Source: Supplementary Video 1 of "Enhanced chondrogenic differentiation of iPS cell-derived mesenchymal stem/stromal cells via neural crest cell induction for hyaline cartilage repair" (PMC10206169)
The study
The authors turn human induced pluripotent stem cells (line 1231A3) into neural crest-like cells, then into mesenchymal stem/stromal cells (iMSCs), and test culture conditions for making cartilage-like spheroids from them. Conditions tested include a stepwise protocol using PDGF-BB, TGF-β3, BMP4 and the small molecule TD-198946.

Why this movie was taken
It follows the behaviour of spheroids made with the stepwise protocol from iMSCs expanded in T1 medium. Two spheroids, each already differentiated for 21 days, were placed in one well of a U-bottom 96-well plate in chondrogenic medium. An automated incubator microscope (BioStation CT) took images every 30 min for the first 4 days; the file has only about 25 distinct frames, so the interval between them is unsure. Single greyscale panel, apparently transmitted light: spheroids look dark on a bright background. No fluorescent marker is mentioned. No clock or scale bar is visible in the frames supplied; spheroids in the study's transplant experiments were about 500 µm across.

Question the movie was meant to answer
How do the shape, outline and position of two spheroids sharing a well change, if at all, over four days?

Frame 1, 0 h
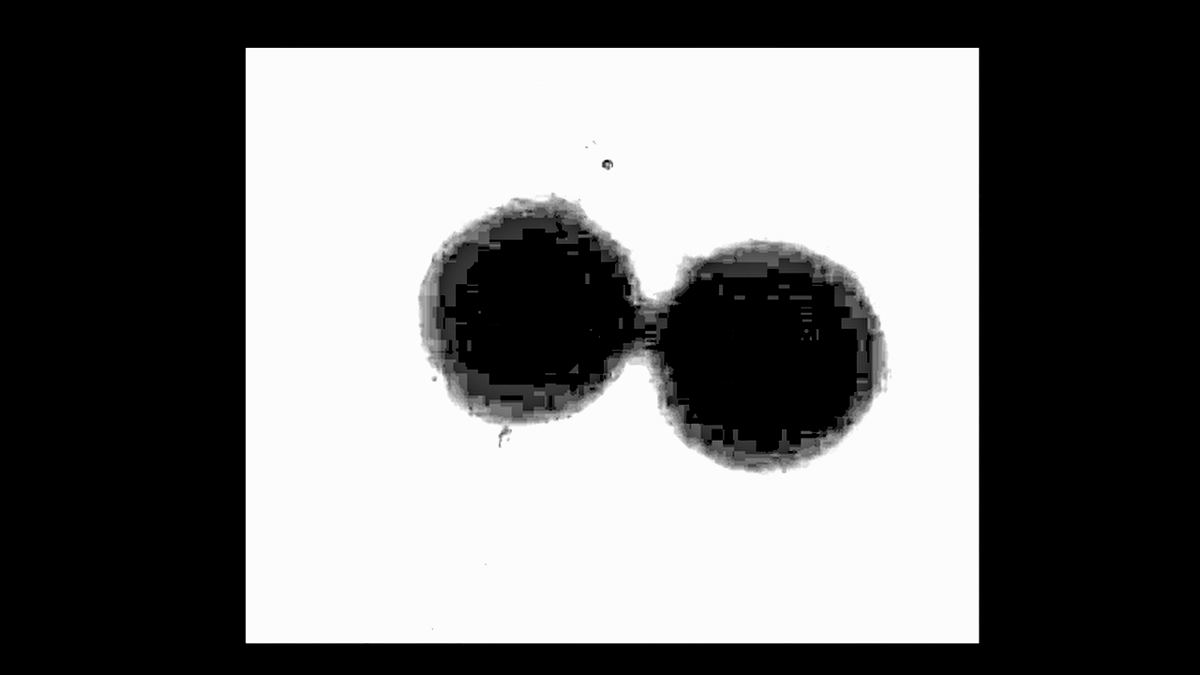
Each spheroid is a cartilage-like microtissue: iPSC-derived mesenchymal cells that have spent 21 days under chondrogenic cues. In comparable cultures, such cells round up and secrete collagen II and aggrecan, often beneath a thin skin of flatter, more fibroblast-like cells. This unlabelled view cannot show those layers or molecules; the dark cores mean only that the tissue is thick and scatters or absorbs light.

The experiment probes whether two such tissues can still become one. The U-shaped well brings them together by gravity. Fusion would then need surface cells to adhere, through cadherins and integrins, and to move or contract so that tissue surface tension widens the neck and rounds the pair. Matrix deposited across the junction could weld it, but a stiff matrix already surrounding the cells should resist rounding.

At the start, the spheroids are similar in size and each is still nearly round, so little merging has occurred. They already meet at a narrow neck, roughly a quarter of a spheroid's diameter, with concave flanks running smoothly from one surface to the other. This probably marks early adhesion by surface cells or matrix, although a projected silhouette could also show close contact without a true tissue bridge.

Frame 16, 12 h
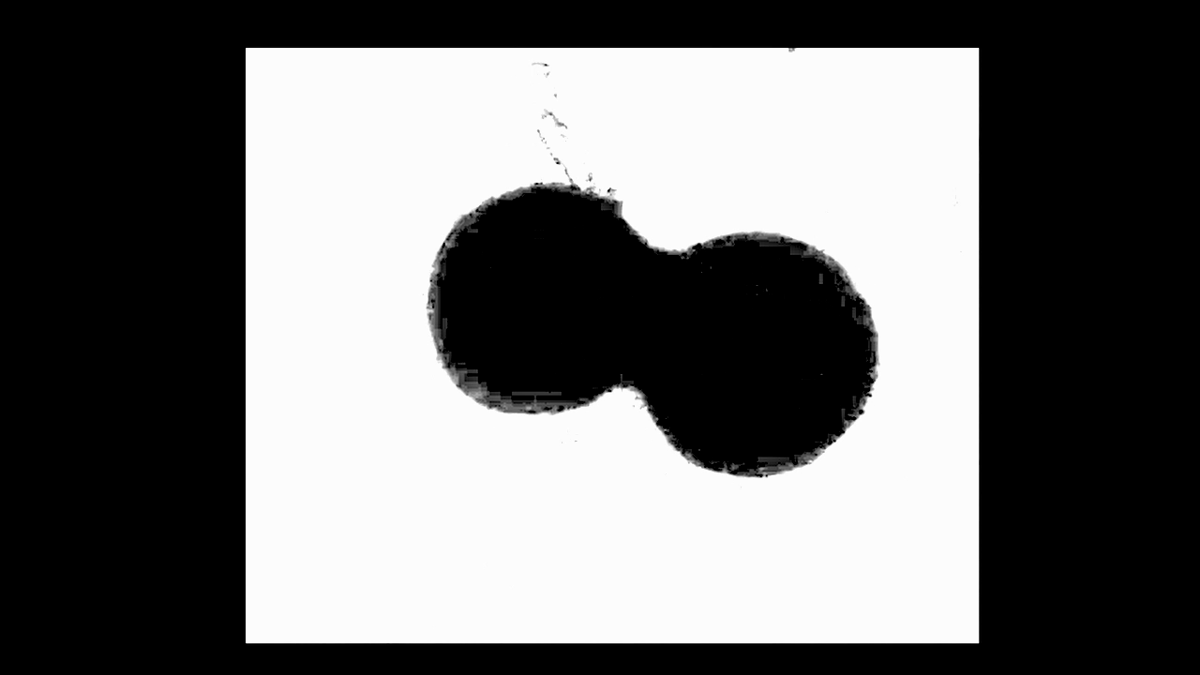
The two spheroids are now fusing: their contact has widened from about a quarter to roughly 60% of a spheroid's diameter. Little changes in the first 4 h. By 8 h the contact is much broader, though a sharper focus accounts for an uncertain part of that jump and suggests the smooth flanks I described at 0 h were partly blur.

At 8 h a thin strand spans the cleft on one side, with a gap beneath it. By 12 h that gap has closed into a smooth concave saddle. Surface cells, perhaps with matrix fibres, probably bridged the notch, then spread or contracted to zip it shut. Between 8 and 12 h, at matched focus, the pair also shortens by about 3%, as expected if adhesion and tissue tension draw the two together. The blurred outlines at 0 and 4 h are too soft to show whether any shortening came earlier.

Both lobes stay rounded, so the remodelling is concentrated near the junction. That would suit a mobile cell skin over stiffer matrix-rich cores, but the silhouette cannot show whether cells mix inside.

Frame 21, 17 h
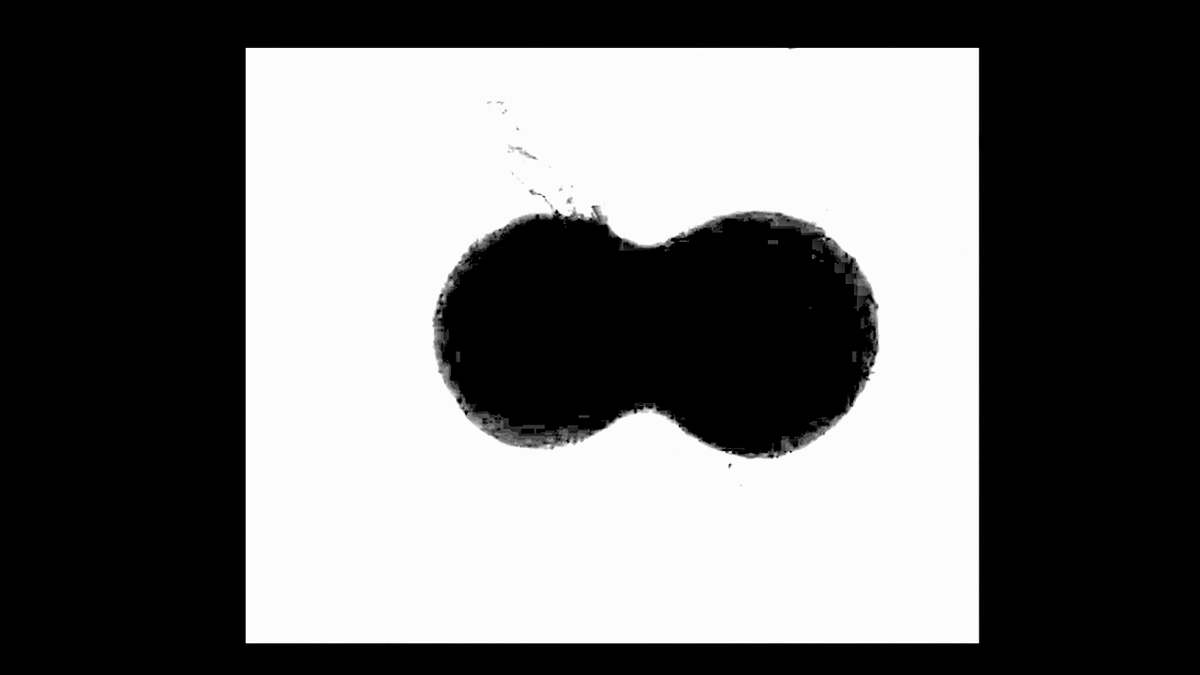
The paired spheroids keep fusing and now behave mechanically as one body. The neck widens from about 60% to nearly 70% of a lobe's diameter, and the pair shortens by roughly another 3%. Both clefts become shallower by about a fifth and more evenly curved. This fits surface tension acting on the most curved tissue: adherent, actomyosin-contracting cells probably fill the notch while the lobes are drawn together. Matrix added at the junction could also widen the neck, but would not by itself explain the shortening.

The whole pair also turns by about 14°, and the loose fibres on one lobe turn with it. That supports a true tissue bond and suggests the fibres are attached to the spheroid. The turn itself may be passive, from plate handling or settling, rather than cell-driven.

The outer caps remain round, so these tissues still flow only slowly, probably restrained by their matrix.

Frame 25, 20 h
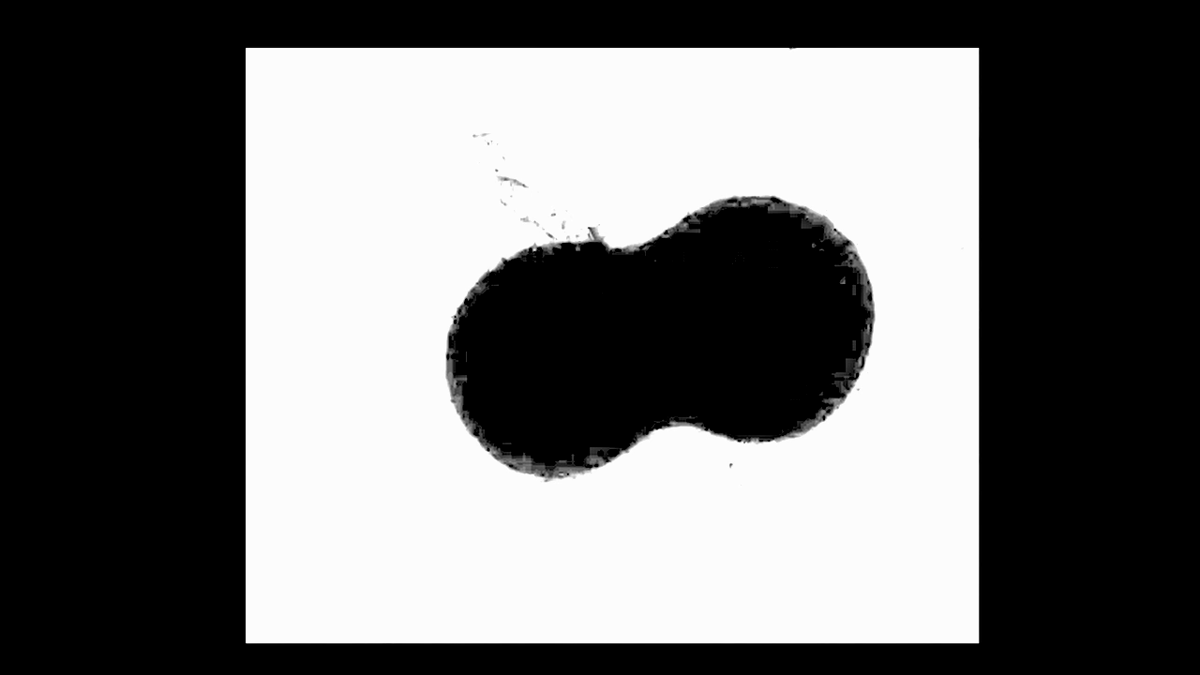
The fused tissue keeps rounding up, with no sign of matrix having locked the junction yet. The neck widens from nearly 70% to about three-quarters of a lobe's diameter, both clefts lose roughly a quarter of their depth, and the pair shortens by about 2%. The neck gains about as much width as in the previous interval, so fusion is holding its pace. Cells or matrix are probably moving into the neck while the lobe centres draw together a little. Surface-cell contraction around the concave neck would do this; new matrix there could contribute, but the silhouette cannot separate them.

The bonded pair turns by about another 13°. A nearby speck hardly moves, which argues that the tissue itself turned in the well rather than the plate shifting. Gentle fluid motion or settling as the shape changes remains likelier than cell-driven rotation. The loose fibres stay anchored beside the cleft but turn only about half as far, suggesting flexible tethers trailing in the medium, or an anchor tilted by the filling of the cleft beside it.

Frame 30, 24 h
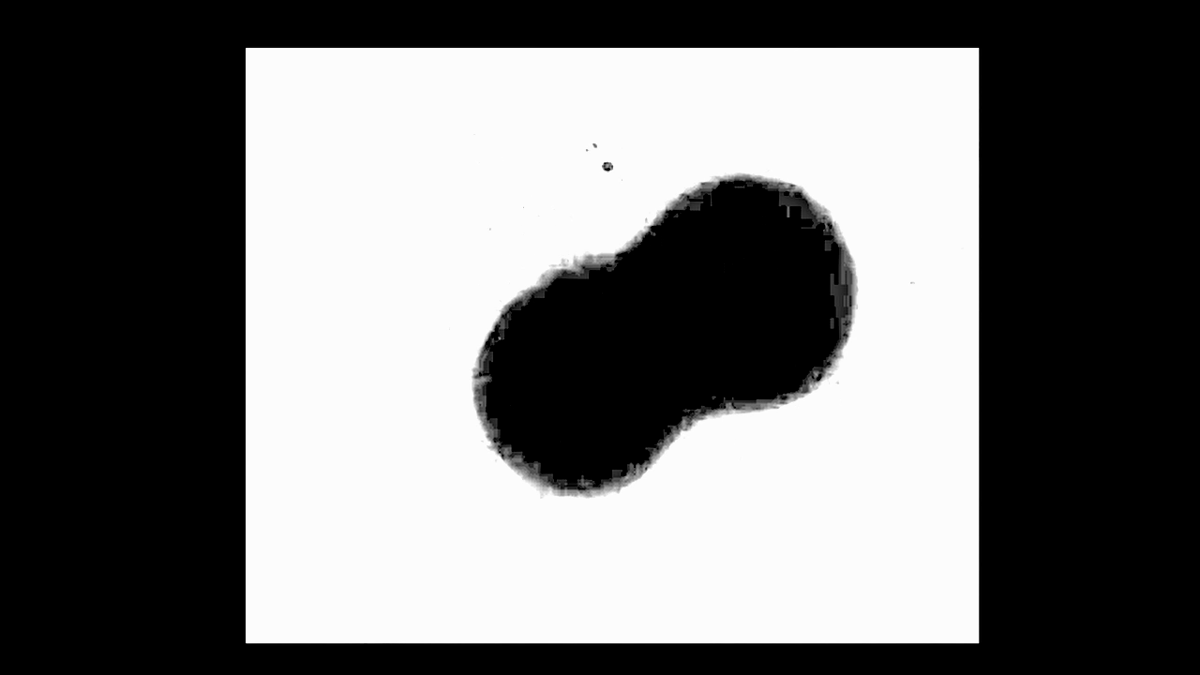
Fusion continues without a pause. The neck widens from about three-quarters to four-fifths of a lobe's diameter, and both clefts lose roughly a fifth of their depth. The pair also becomes less elongated, though only slightly on the raw outline. Focus has softened since 20 h and trims the whole silhouette by about 5%. Such trimming alone would make the pair look more elongated and leave the neck-to-lobe ratio unchanged, so the changes in proportion are real. The smaller overall outline is not evidence of compaction. Cells and matrix are probably still moving into the saddle under surface tension, although its sharpest curvature has gone, and matrix has not yet arrested them.

The fused body turns by nearly 20° but stays almost centred, probably passively in the curved well. The loose fibres no longer trail outward: only a ragged fringe remains by their former anchor. The particles now visible nearby lie where they lay at 0 and 4 h, when the focus was equally soft and the fibres could not be seen. The fibres have therefore most likely dropped out of the focal plane, rather than detached or been pulled in by cells.

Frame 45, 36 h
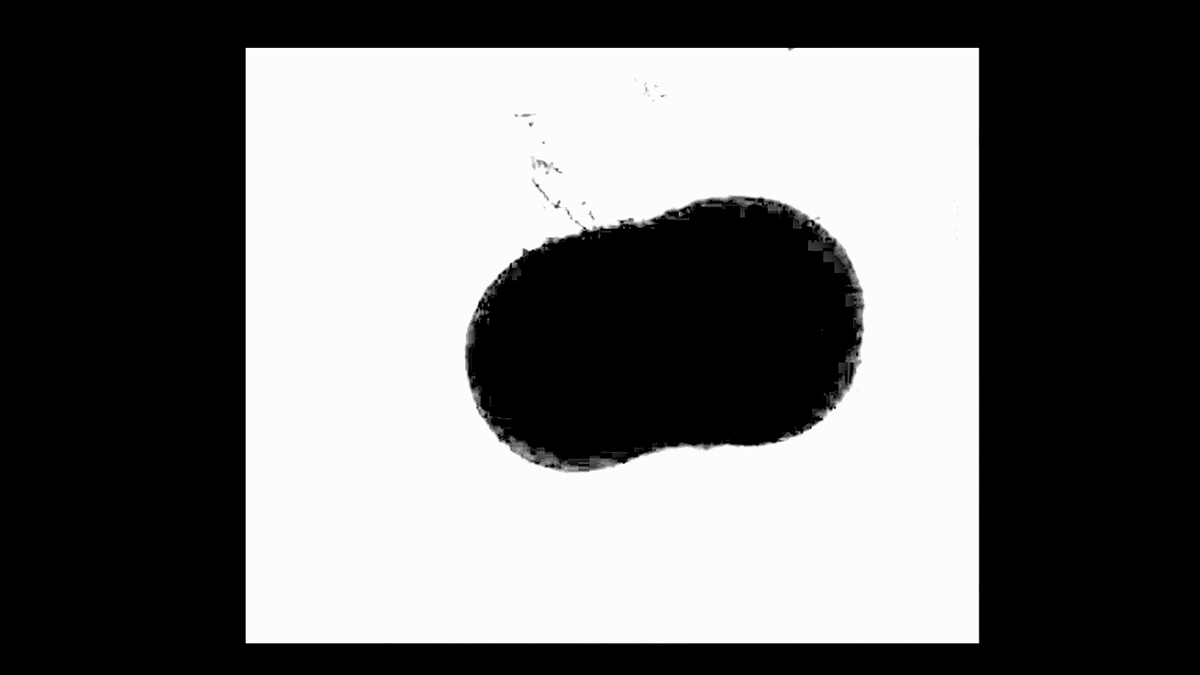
Fusion carries on steadily, and the pair now looks more like one capsule-shaped tissue than two joined spheroids. The neck widens from about four-fifths of a lobe's diameter at 24 h to about 86% at 28 h, nine-tenths at 32 h and nearly 95% at 36 h, leaving only shallow dents. The length-to-width ratio falls from about 1.7 to 1.6 over the same hours. Focus sharpens between 28 and 32 h and broadens the whole outline, but the proportions change in the same direction before, across and after that step. Cells and matrix are therefore probably still relaxing into the saddle under surface tension, with no lasting block from a stiff matrix.

The joined body first turns about 10°, then swings back roughly 30°. This reversal favours passive rocking in the well over sustained cell-driven rotation.

As focus sharpens, the fibres show again at their old anchor and swing with the body, so they never detached.

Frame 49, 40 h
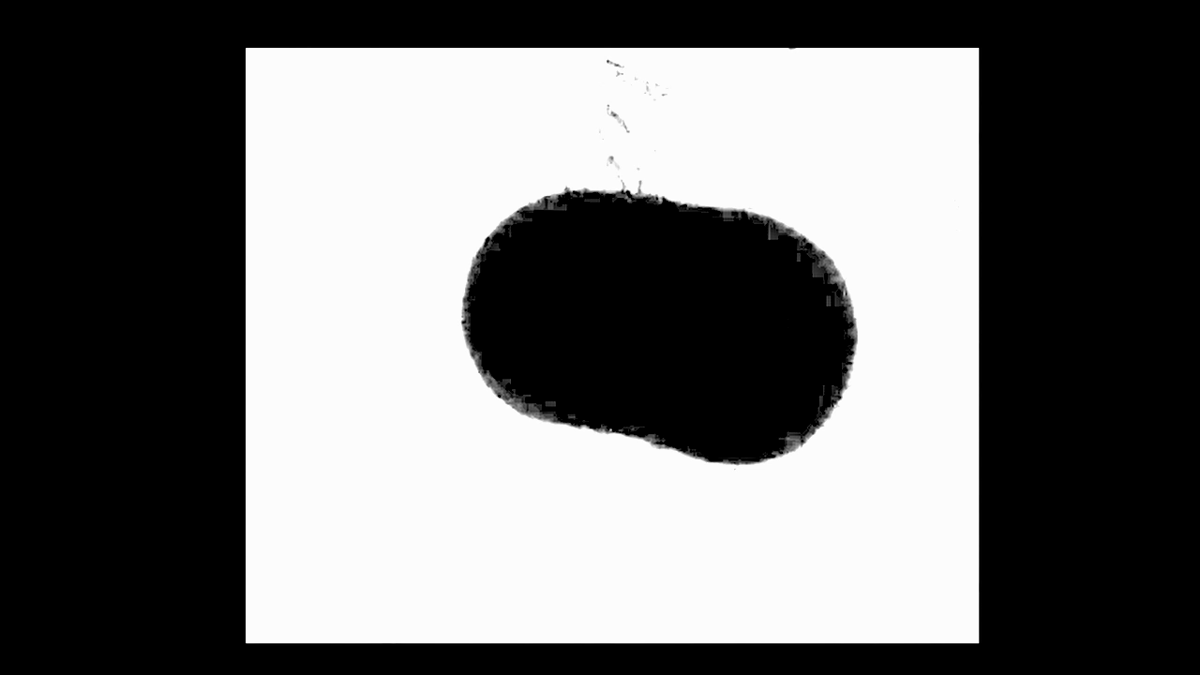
The notch is nearly full, but the tissue as a whole goes on rounding. The neck gains only a percent or so and is now about 95% of a lobe's width, as expected once most of the curvature that drives it has gone. The saddle beside the fibres is almost flat, while the opposite one remains a shallow dent. The pair still shortens by about 2%, and its length-to-width ratio falls from about 1.6 to 1.55. Surface cells and matrix have probably nearly levelled the junction, so further change must come increasingly from rearranging whole matrix-rich lobes. That should be slower than filling a notch, though one interval cannot separate matrix resistance from weakened surface tension.

The fused body turns by nearly 25° with no visible bending at the neck, so the junction transmits the motion mechanically. The fibres swing through nearly the same angle from the same anchor, while a cluster of particles nearby stays put. The tissue therefore turned within the well, probably passively, taking its attached fibres with it.

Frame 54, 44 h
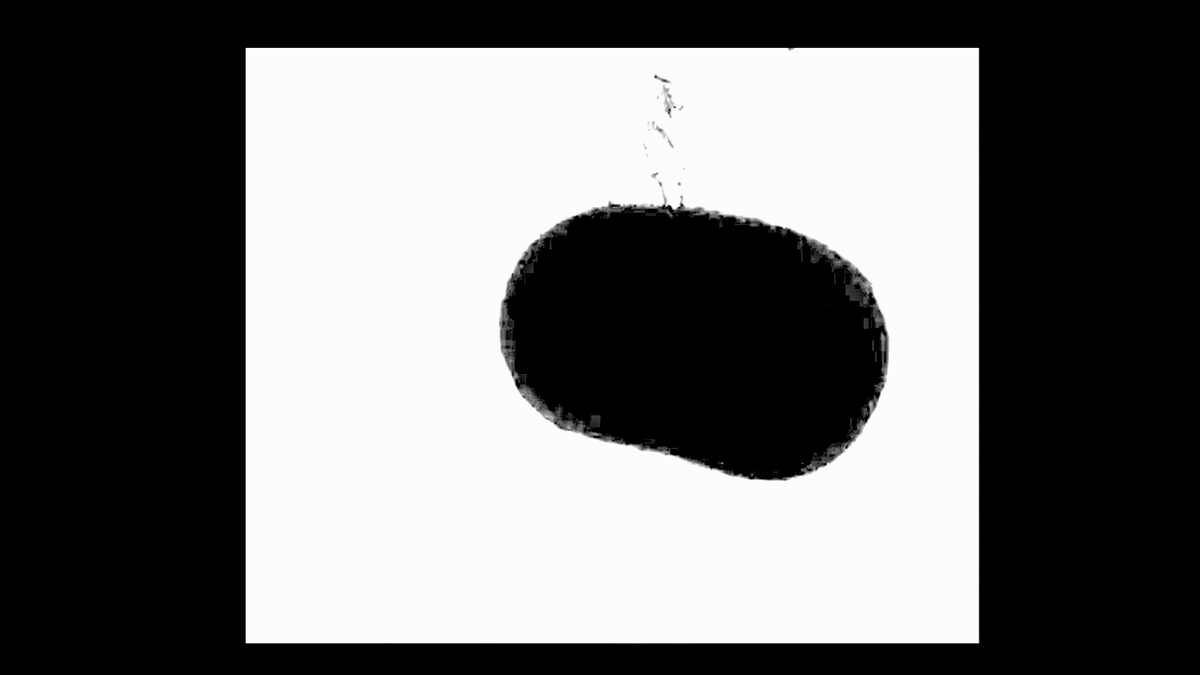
Fusion creeps on, and the tissue is now starting to look like a single rounding body rather than two lobes with a filled notch. The saddle beside the fibres, almost flat at 40 h, now bows slightly outward, while the opposite dent is shallower but still visible. The body shortens by 1–2% without becoming narrower, which fits slow rounding better than overall compaction, although a slight tilt could produce so small a change. With little inward curvature left at the junction, surface cells probably contribute mainly as a tense skin around the whole body. Further rounding would require the matrix-rich lobes to deform, but the silhouette cannot show whether cells or matrix rearrange inside.

The tissue shifts sideways by about a tenth of its length with almost no turning. The fibres keep their arrangement and move with their anchor. Their outer ends now reach the particle cluster that lay apart from them at 40 h, so the dense tuft there is probably the two overlapping or touching rather than the strands contracting. The shift is probably passive; it gives no evidence of migration.

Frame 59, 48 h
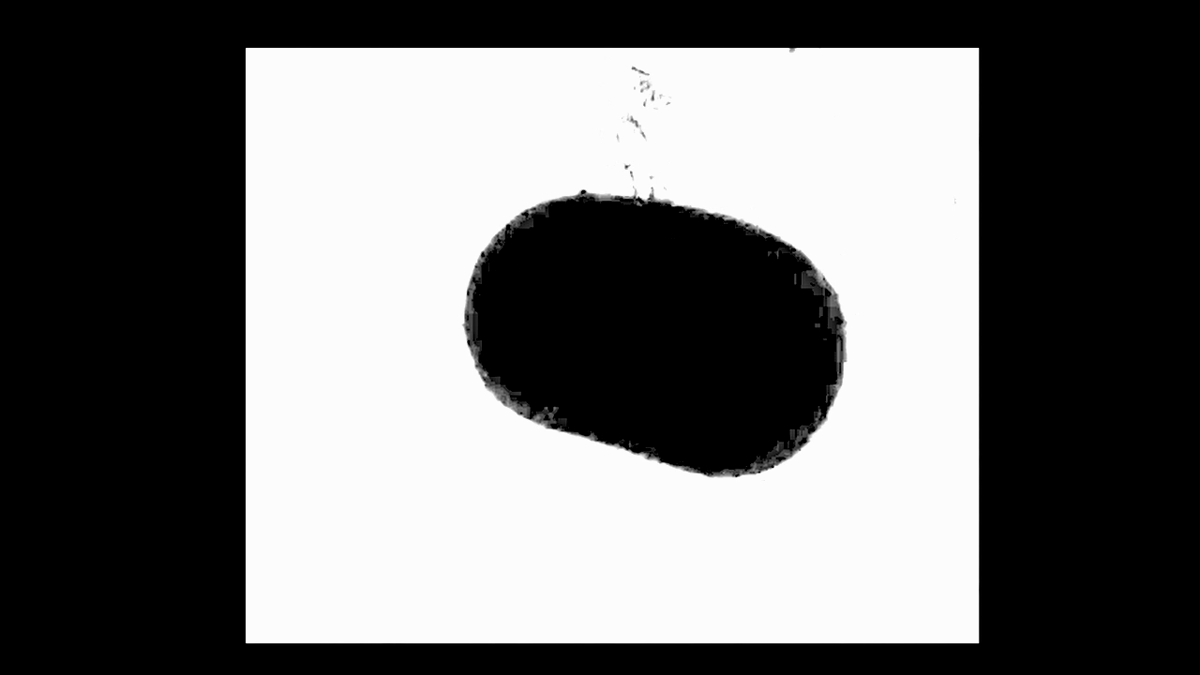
The fused tissue has now nearly erased the last trace of its junction. The dent opposite the fibres, still faintly concave at 44 h, is close to straight, so the neck is almost as wide as the lobes. The body shortens by only about 1–2%, near measurement error, and remains roughly one and a half times as long as it is wide. Filling the notch has therefore run well ahead of rounding, as expected if the surface layer remodels readily while matrix-rich lobes probably resist deformation; the geometry of any two merging drops would also fill the notch first. Fresh matrix in the dent could contribute as well.

A small bump on the surface and the fibres' anchor keep about the same spacing, so the surface between them shows no measurable stretching or contraction over these hours.

The tissue slides back by about a tenth of its length, almost undoing its shift of the previous interval, and turns only a few degrees, carrying the fibres along, while a distant speck stays put. A slide that reverses within hours suggests passive settling in the curved well rather than directed migration, although the silhouette cannot exclude cell traction.

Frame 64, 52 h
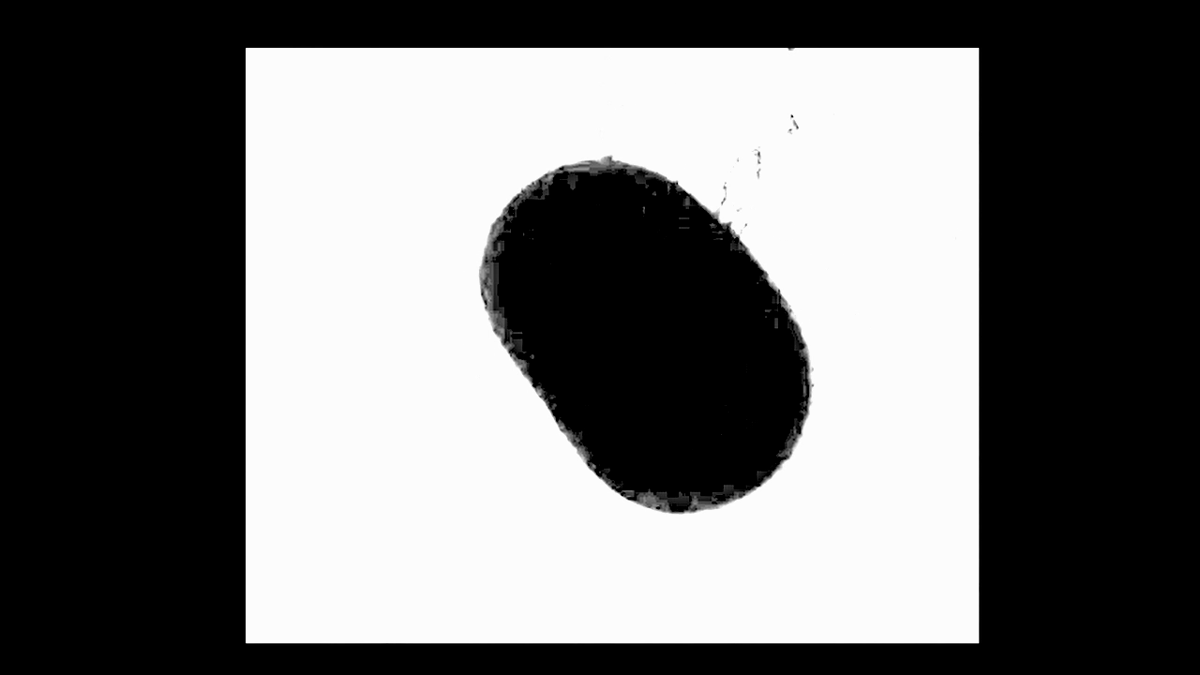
The fused tissue keeps rounding slowly while it turns as one body. It shortens by about 1.5% and widens by about 1%, taking the length-to-width ratio from 1.50 to about 1.46. Each change is small, but it matches the pace of the preceding intervals, so there is no sign of a mechanical lock. The fibre side bows out a little more, and the old junction opposite is now essentially straight. With the notch filled, no sharp curvature is left to drive local movement of cells or matrix. Further rounding probably depends on slow deformation of the matrix-rich lobes under a tense surface.

The body turns by about 35–40° almost on the spot, without the sideways sliding of the previous two intervals. The fibres swing by about the same angle from their anchor, and a small bump beside them appears to keep its spacing, so the surface there rotates with the core rather than flowing over it. Passive turning in the curved well remains likeliest, although the silhouette cannot exclude cell traction.

